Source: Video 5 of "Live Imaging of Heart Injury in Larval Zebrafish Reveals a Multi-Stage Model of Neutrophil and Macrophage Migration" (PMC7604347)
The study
The authors injure zebrafish larvae at 3 days post fertilization, either by laser at the tip of the heart ventricle or by cutting the tail fin with a scalpel, and use live imaging to follow neutrophils and macrophages from arrival through to the resolution of inflammation.

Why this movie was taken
It belongs to the part asking how immune cell numbers at a wound come back down. It shows a Tg(mpx:GFP;mpeg1:mCherry) larva after tail fin transection, with no drug treatment mentioned. Green is mpx:GFP, the neutrophil marker; magenta is mpeg1:mCherry, the macrophage marker; overlap of the two looks pale or white. It is a single-panel light sheet fluorescence timelapse at the tail wound edge, each frame a maximum intensity projection of a 3D stack, so cells at different depths can appear to overlap. Light sheet imaging was done at about 23°C. There is no tissue marker, and no clock or scale bar is visible in the frames checked. Tail timelapses used for cell tracking in the study had 1 min intervals, but the interval here is not stated. Many of the file's frames are repeats.

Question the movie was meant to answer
What happens over time to individual immune cells, macrophages in particular, at the tail wound edge?

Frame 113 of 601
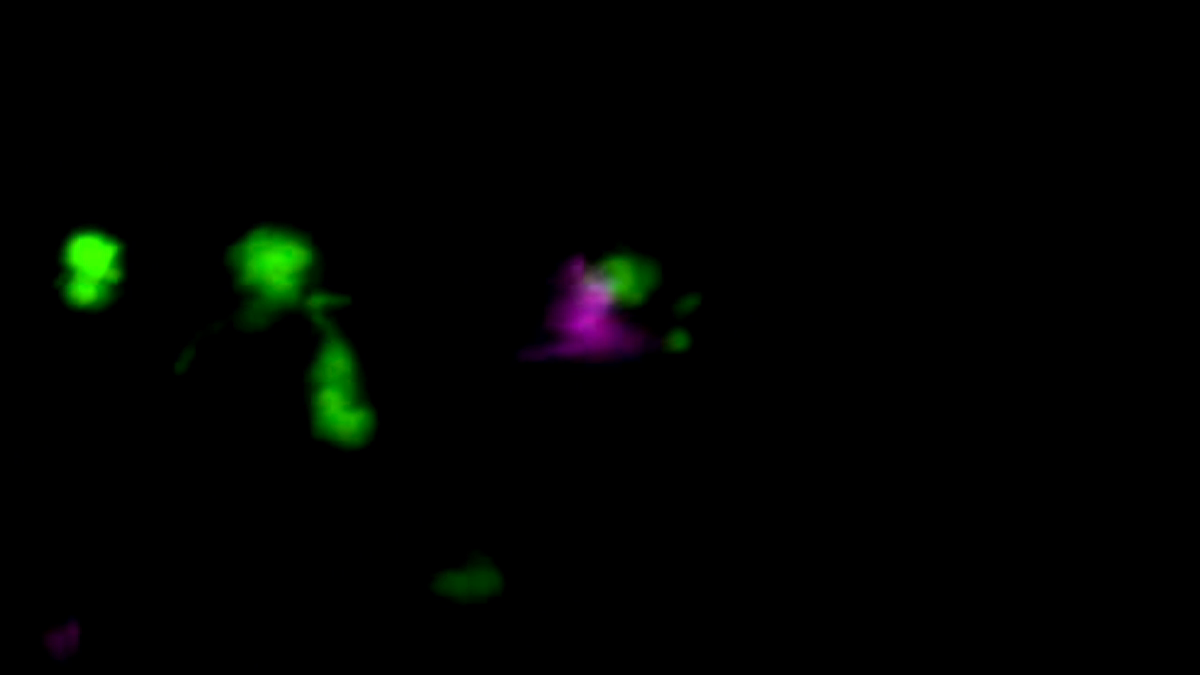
About 1 hour after the cut (labelled 1 hpi), the tail fin has already drawn in two kinds of innate immune cell: neutrophils, reporting mpx:GFP, and macrophages, reporting mpeg1:mCherry. In other inflammation, resolution follows as neutrophils crawl away (reverse migration) or die and are engulfed (efferocytosis), although engulfment of dying neutrophils had not been reported in larval zebrafish wounds (PMC8601713). The movie tests which fates individual cells meet, macrophages especially.

The wide opening view holds several macrophages among more numerous neutrophils. One macrophage lengthens, branches and crawls roughly 100 µm, so it is alive and motile. Ahead of it, an elongated neutrophil becomes lobed, then rounds up and leaves two small mpx:GFP bodies beside it. These are probably shed fragments of a damaged or dying cell; rounded neutrophils that release fragments can also become the centre of a swarm (PMC8298094). The macrophage stretches out beneath this neutrophil, one process overlapping a small body, then gathers into a shorter, still spread cell whose marker overlaps the neutrophil's edge. This fits probing or early uptake, although projection could stack cells at different depths. Both bodies remain outside the macrophage, so they have not been cleared. Whether the neutrophil or its debris attracted it is a guess.

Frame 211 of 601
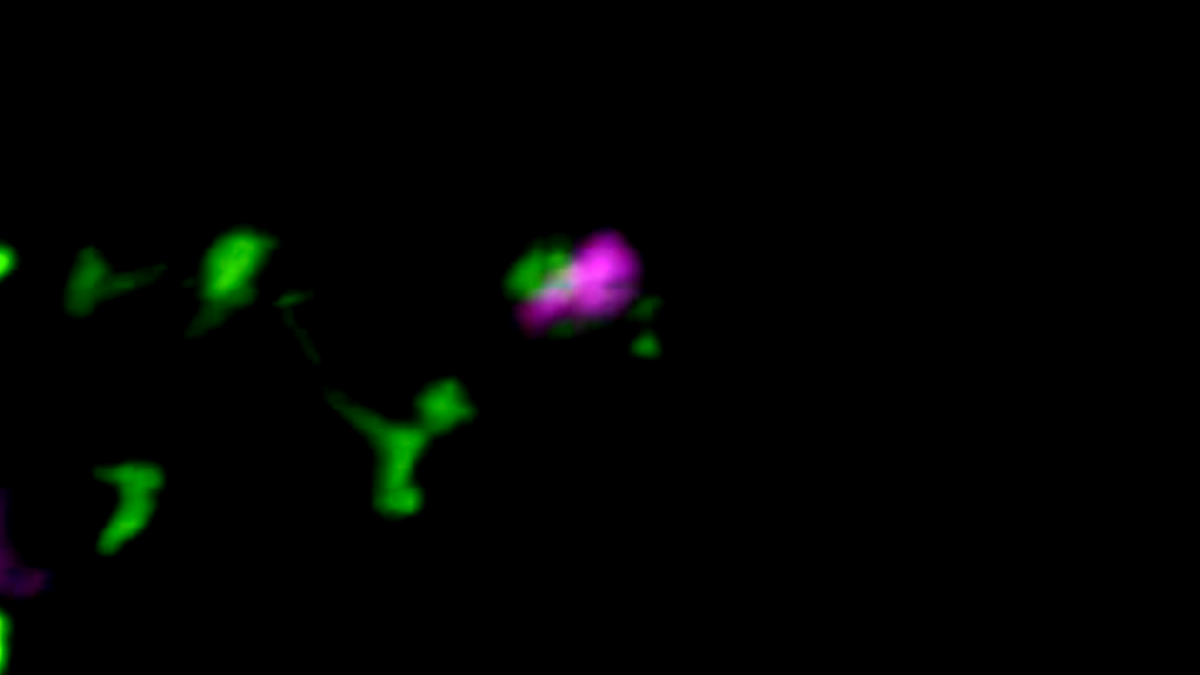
The macrophage beside the rounded neutrophil pulls in its spread base and drawn-out process, rounds up, and so apparently loses its grip on the surrounding tissue. The authors mark this cell as about to die, and rounding fits an early step of death, but it is not yet proof. Its mpeg1:mCherry first splits into a large and a small lobe on either side of the neutrophil. The bulk then lies on the small lobe's side, suggesting a single, still contractile cell shifting its contents rather than breaking up. The stronger signal probably reflects a thicker, more compact cell. The neutrophil stays in contact but now lies on the opposite side, with marker overlap only at the interface, so complete engulfment is not shown.

The small mpx:GFP bodies persist as a pair, favouring neutrophil debris. Other neutrophils stay motile: one branches and crawls away while a thin trailing strand stays anchored near its old site.

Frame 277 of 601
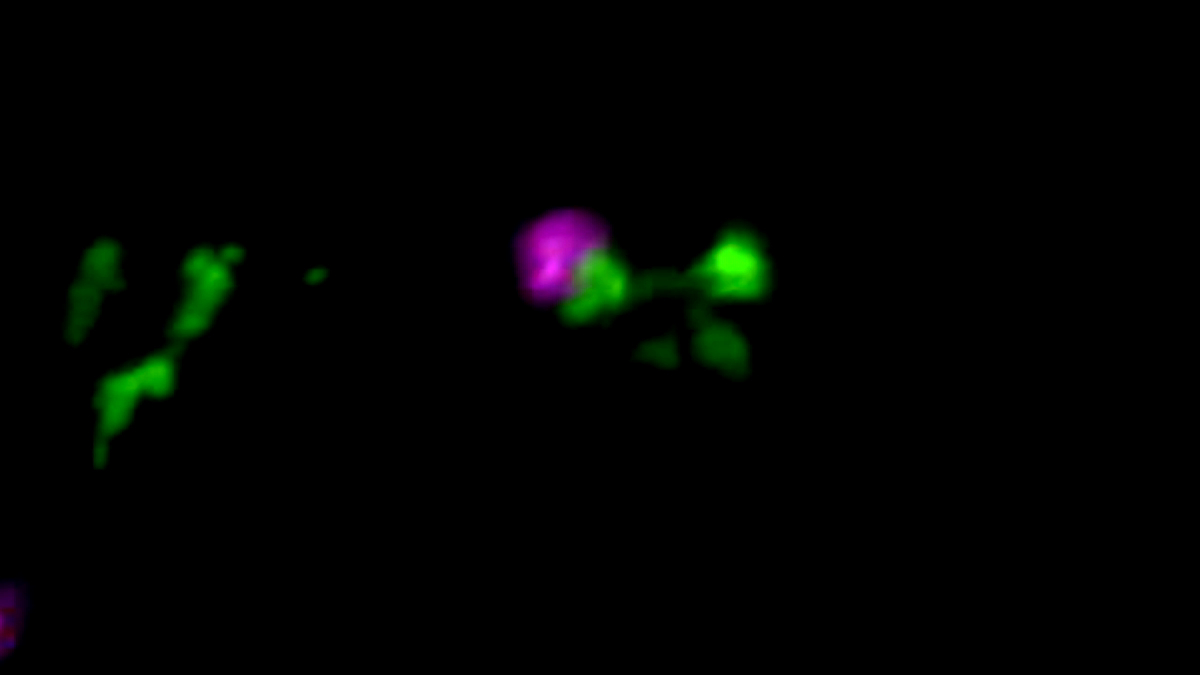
The marked macrophage stays rounded and does not re-spread. It briefly pushes out a blunt point, so it can still deform, then settles into a near-spherical body roughly 15 µm across without processes, almost where it was. Lasting loss of spreading and crawling fits a cell heading toward death, but it is still whole and retains mpeg1:mCherry, so its membrane has probably not ruptured.

Neutrophils stay active around it. One crawls up and makes contact; mpx:GFP then wraps over the macrophage, gathers beneath it, stretches outward and lies against its other side, joined by a thin strand to a bright neutrophil beyond. This favours living neutrophils probing its surface over one being engulfed, though cells could be exchanging places. Dying cells can attract neutrophils, but crowding at the wound would look similar.

The paired small bodies stay put for several time points, then disappear as dim, shape-changing mpx:GFP appears at their site and moves off. A passing neutrophil may have collected them, though this is unproven. Elsewhere, neutrophils crawling past leave behind a new tiny mpx:GFP body, first seen amid fine wisps of signal and then fixed in place, so it is probably a shed piece of a neutrophil's trailing end.

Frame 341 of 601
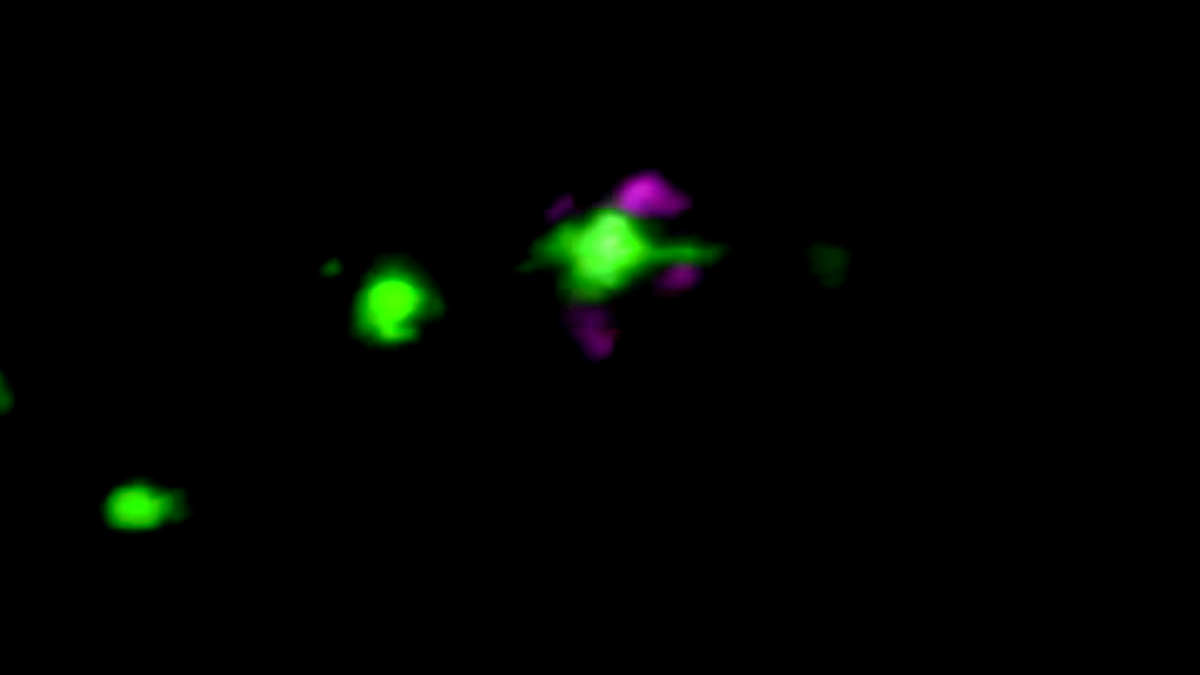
The marked macrophage appears to be breaking apart while neutrophils crowd onto it, the strongest sign so far that it is dying. It first loses its smooth, round outline and is squeezed or spread between neutrophils on both sides. Its main mass stays compact for a while, with a small piece beside it; then, late in the interval, mpeg1:mCherry ends up as several separate pieces around a central neutrophil mass. A thin, hidden, still-connected macrophage could look similar in projection, so lasting separation or drifting of the pieces would settle it.

A branched neutrophil moves up to the cluster just before the neutrophil signal expands over the macrophage, so it probably joined. The pale core could be macrophage material beneath the neutrophils or taken up by them. Neutrophils may be clearing a dying cell, or pulling it apart; cause and consequence cannot be separated here. The neutrophils keep extending processes, so they look alive.

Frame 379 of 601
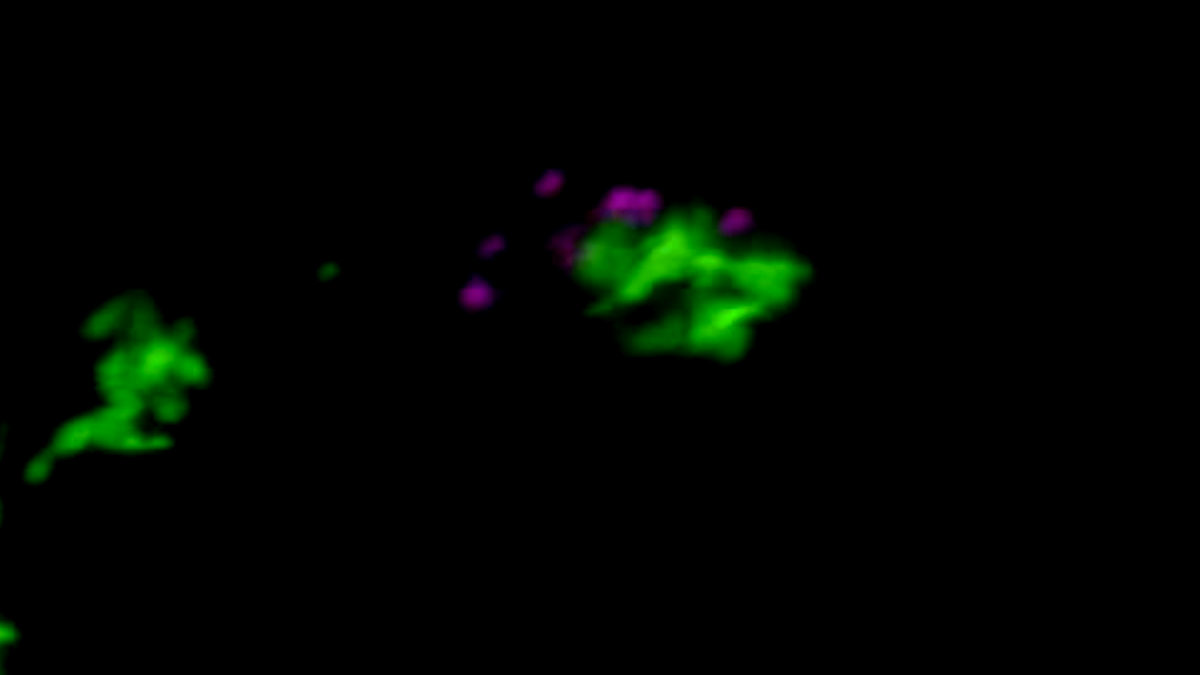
The marked macrophage has now broken up, which settles the doubt left by the previous note: its pieces stay separate and drift apart, so they are not lobes of one hidden cell. Its larger mpeg1:mCherry masses give way to several small, rounded bodies, and by the end two or three lie clear of any neutrophil. Because these bodies keep the marker, many are probably still membrane-bound, fitting apoptotic fragmentation better than simple bursting, although neutrophil tugging could have helped scatter them.

Neutrophils join and leave the cluster and keep reshaping. One extends toward the fragments, then the group's mass lies farther to the other side, leaving some pieces behind. The pale core fades, so much of that overlap was probably stacked cells; uptake of some fragments remains possible but undemonstrated. The weaker total mpeg1:mCherry could reflect leakage, uptake or lost depth.

A tiny mpx:GFP body stays fixed while neutrophils move past, so it is probably shed neutrophil debris.

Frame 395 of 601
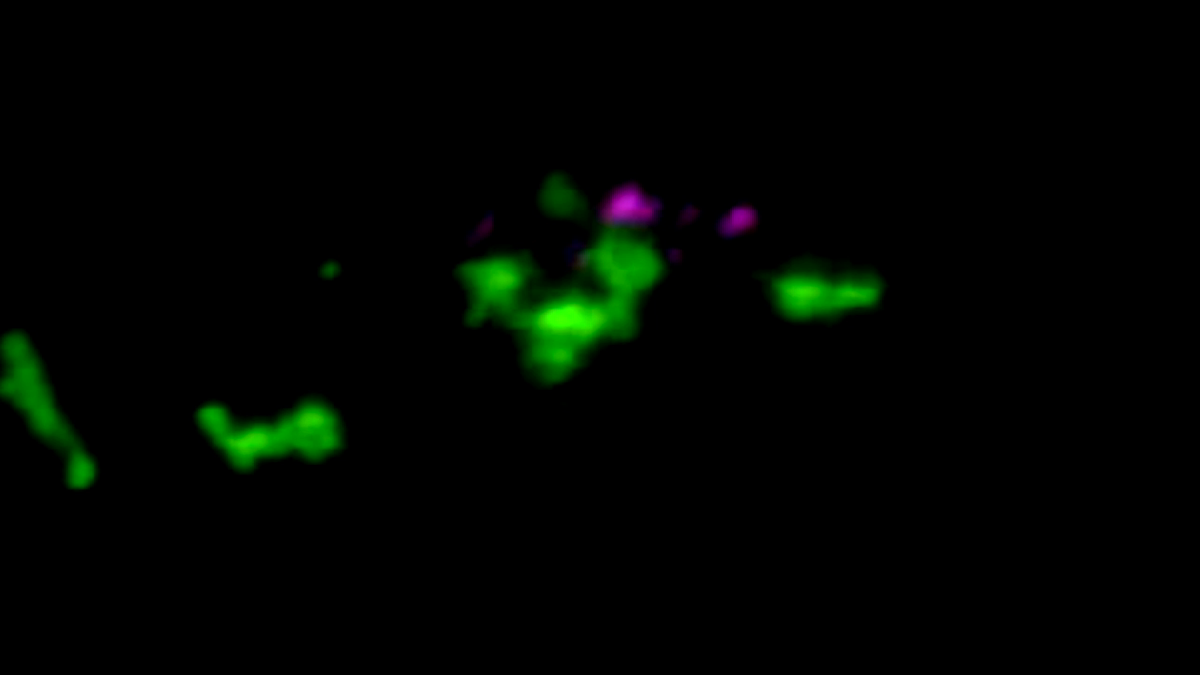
The dead macrophage's remains are dwindling unevenly. Its largest fragment and one smaller body stay almost in place and keep mpeg1:mCherry, whereas pieces on the other side briefly form a brighter mass, then shrink to faint specks. That mass dims abruptly before an arriving neutrophil crosses its site, so this neutrophil did not cause the loss. Rupture of a dying fragment, which would release its marker, is a likely explanation; breakup into smaller pieces or drift out of the imaged depth would look similar.

Neutrophils keep turning over around the remains. One crawls in, passing the tiny fixed mpx:GFP body without removing it, and joins the cluster. On the opposite side another stretches out, detaches and leaves the smaller macrophage fragment behind. A rounded neutrophil stays against the largest fragment with little marker overlap, which shows lasting contact but not engulfment. A dim mpx:GFP body newly appears beside that fragment; it may be part of a deeper neutrophil.

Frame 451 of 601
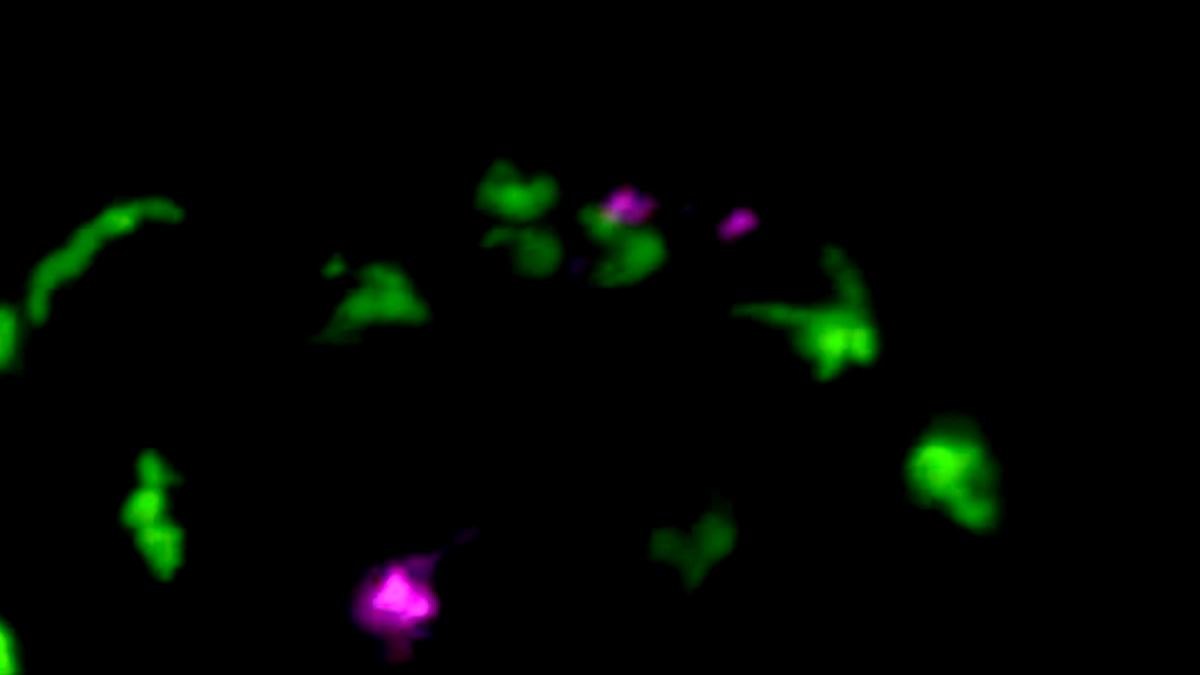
The dead macrophage's remains have reached a slow phase: the largest fragment and the smaller body stay in place and keep most of their mpeg1:mCherry, so they are probably still sealed, while the finer specks nearly vanish. Neutrophils first gather against the largest fragment, then the group thins and neutrophils spread through the surrounding tissue. Clustering here is therefore transient, and dispersal alone does not show that they are leaving the wound for good.

The dim mpx:GFP body beside that fragment brightens and changes shape, supporting a living neutrophil. Another neutrophil underneath finishes with a small marker overlap at the fragment's edge, which fits contact or early uptake, but the fragment is not enclosed. Neutrophils also touch the tiny fixed mpx:GFP body without removing it.

Late on, a bright, intact macrophage moves into the field, compact with a thin process extended toward the remains. It could be a scavenger responding to them, but only continued approach and uptake would show that.

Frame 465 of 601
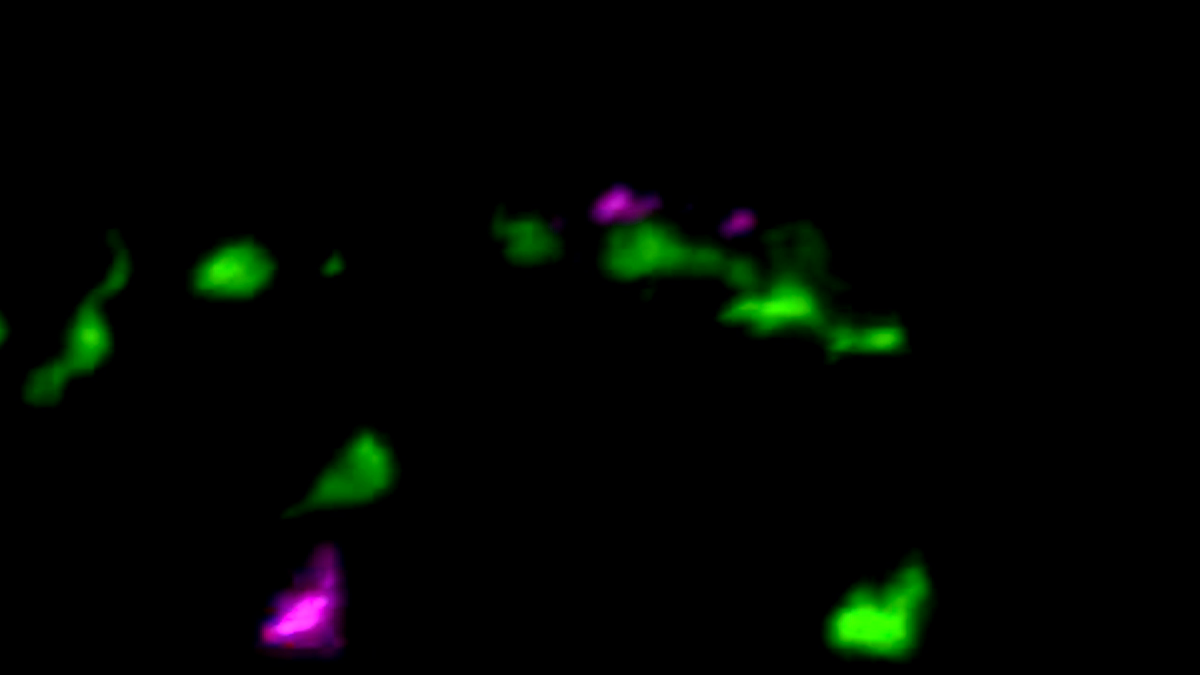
The intact macrophage is not closing in on the dead one's remains. It loses the thin process that pointed toward them, shifts slightly farther away and reshapes, which weakens the scavenger idea, though it could still turn back. A neutrophil crawls up and meets it with brief marker overlap, then apparently separates and heads toward the remains, body leading and thin tail trailing. This fits a passing contact, or two cells stacked in depth, rather than engulfment. The macrophage ends with a new process extended toward the departing neutrophil, so it is clearly active; whether it is following a cue is a guess.

At the remains, the neutrophil overlap on the largest fragment disappears, returns and disappears again while the fragment stays, arguing against early uptake. The smaller fragment dims slightly. Several neutrophils stretch into a near-continuous line beneath both pieces as another crawls steadily away, so local traffic continues in both directions. The tiny fixed mpx:GFP body outlasts yet another neutrophil's visit.

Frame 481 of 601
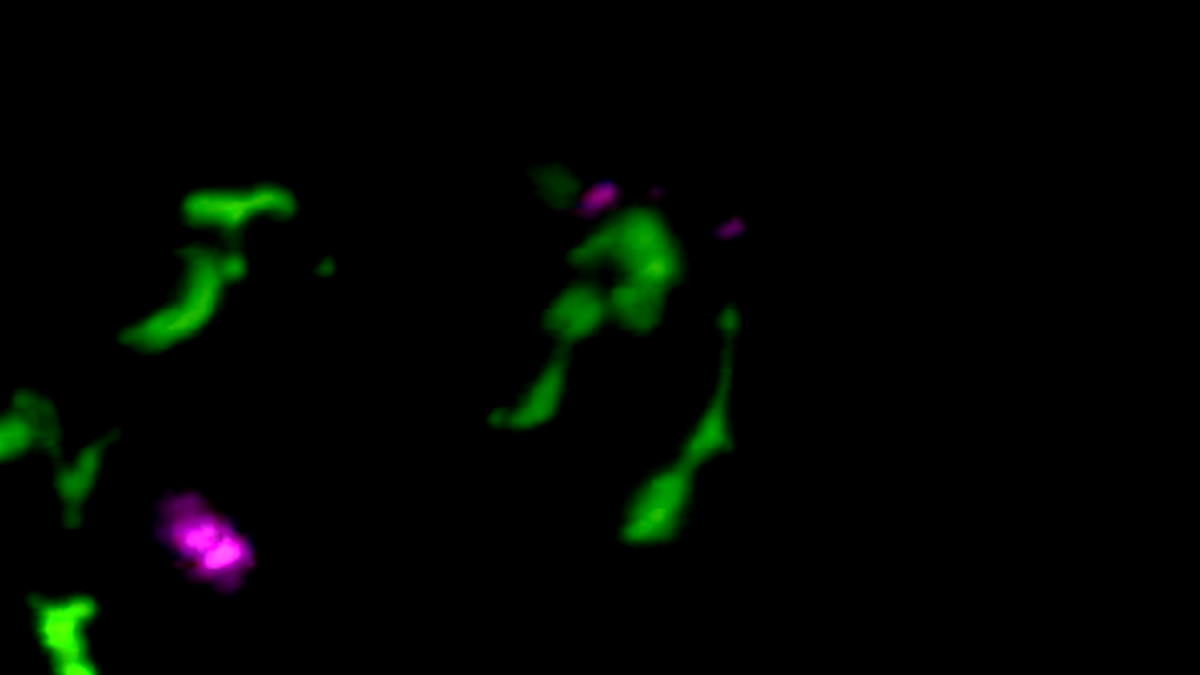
The newly arrived macrophage crawls past the dead cell's remains rather than toward them. It travels sideways, its earlier process thins and swings behind it like a retracting tail, and a broad, blunt front replaces it. The neutrophil it had reached for heads the opposite way, toward the cluster, so the idea that it was following that cell is not supported. This macrophage stays compact and bright yet mobile, unlike the dying one, which rounded up and stopped.

The remains wear down faster. The largest fragment's side lobe separates and fades to a speck, and the main piece loses more than half of its mpeg1:mCherry, mostly at the end of the interval; the smaller body dims too. Neutrophils bunch beneath them with little marker overlap, so leakage or breakup seems likelier than engulfment. A shift out of the imaged depth could add to so abrupt a fall, and uptake followed by rapid mCherry degradation remains possible.

One neutrophil pulls away quickly but then stalls, its long tail still anchored near the remains. Adhesion at the rear, or a second cell along the same track, could explain the thickened strand.

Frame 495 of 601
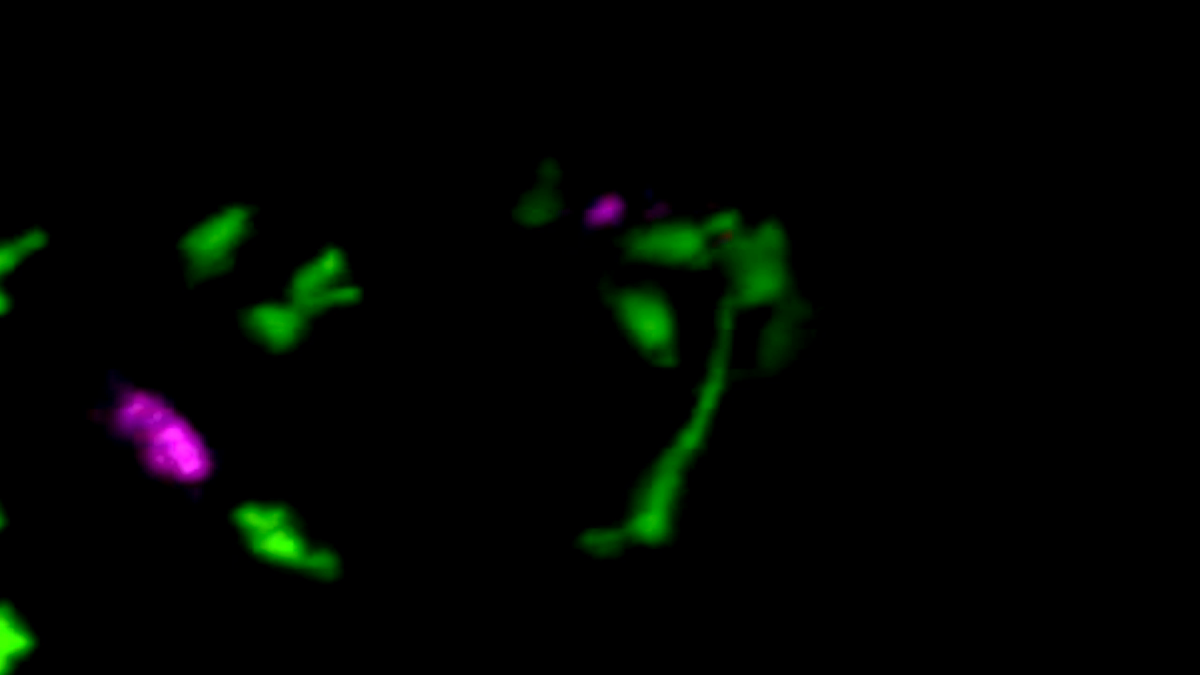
The intact macrophage and a bright neutrophil meet and pass each other, so this is another contact without engulfment. The neutrophil crawls up to the macrophage, their markers overlap at one edge, and then it lies on the opposite side, still bright and whole. The macrophage afterwards moves quickly the other way, elongated, with fine wisps at one end and no obvious mpx:GFP inside. It still does not approach the remains, so scavenging by this cell remains unsupported.

At the remains, the neutrophil group spreads sideways over the smaller fragment, which fades to a trace of mpeg1:mCherry. This loss coincides with neutrophil cover, so uptake is more plausible here than before, although the fragment was already dimming. The largest fragment survives brief overlaps and keeps its marker.

A branched neutrophil now covers the tiny fixed mpx:GFP body; whether it reappears will test removal. The stalled neutrophil's strand smooths into one taper, favouring a single cell with an anchored rear, as it extends a new front sideways.

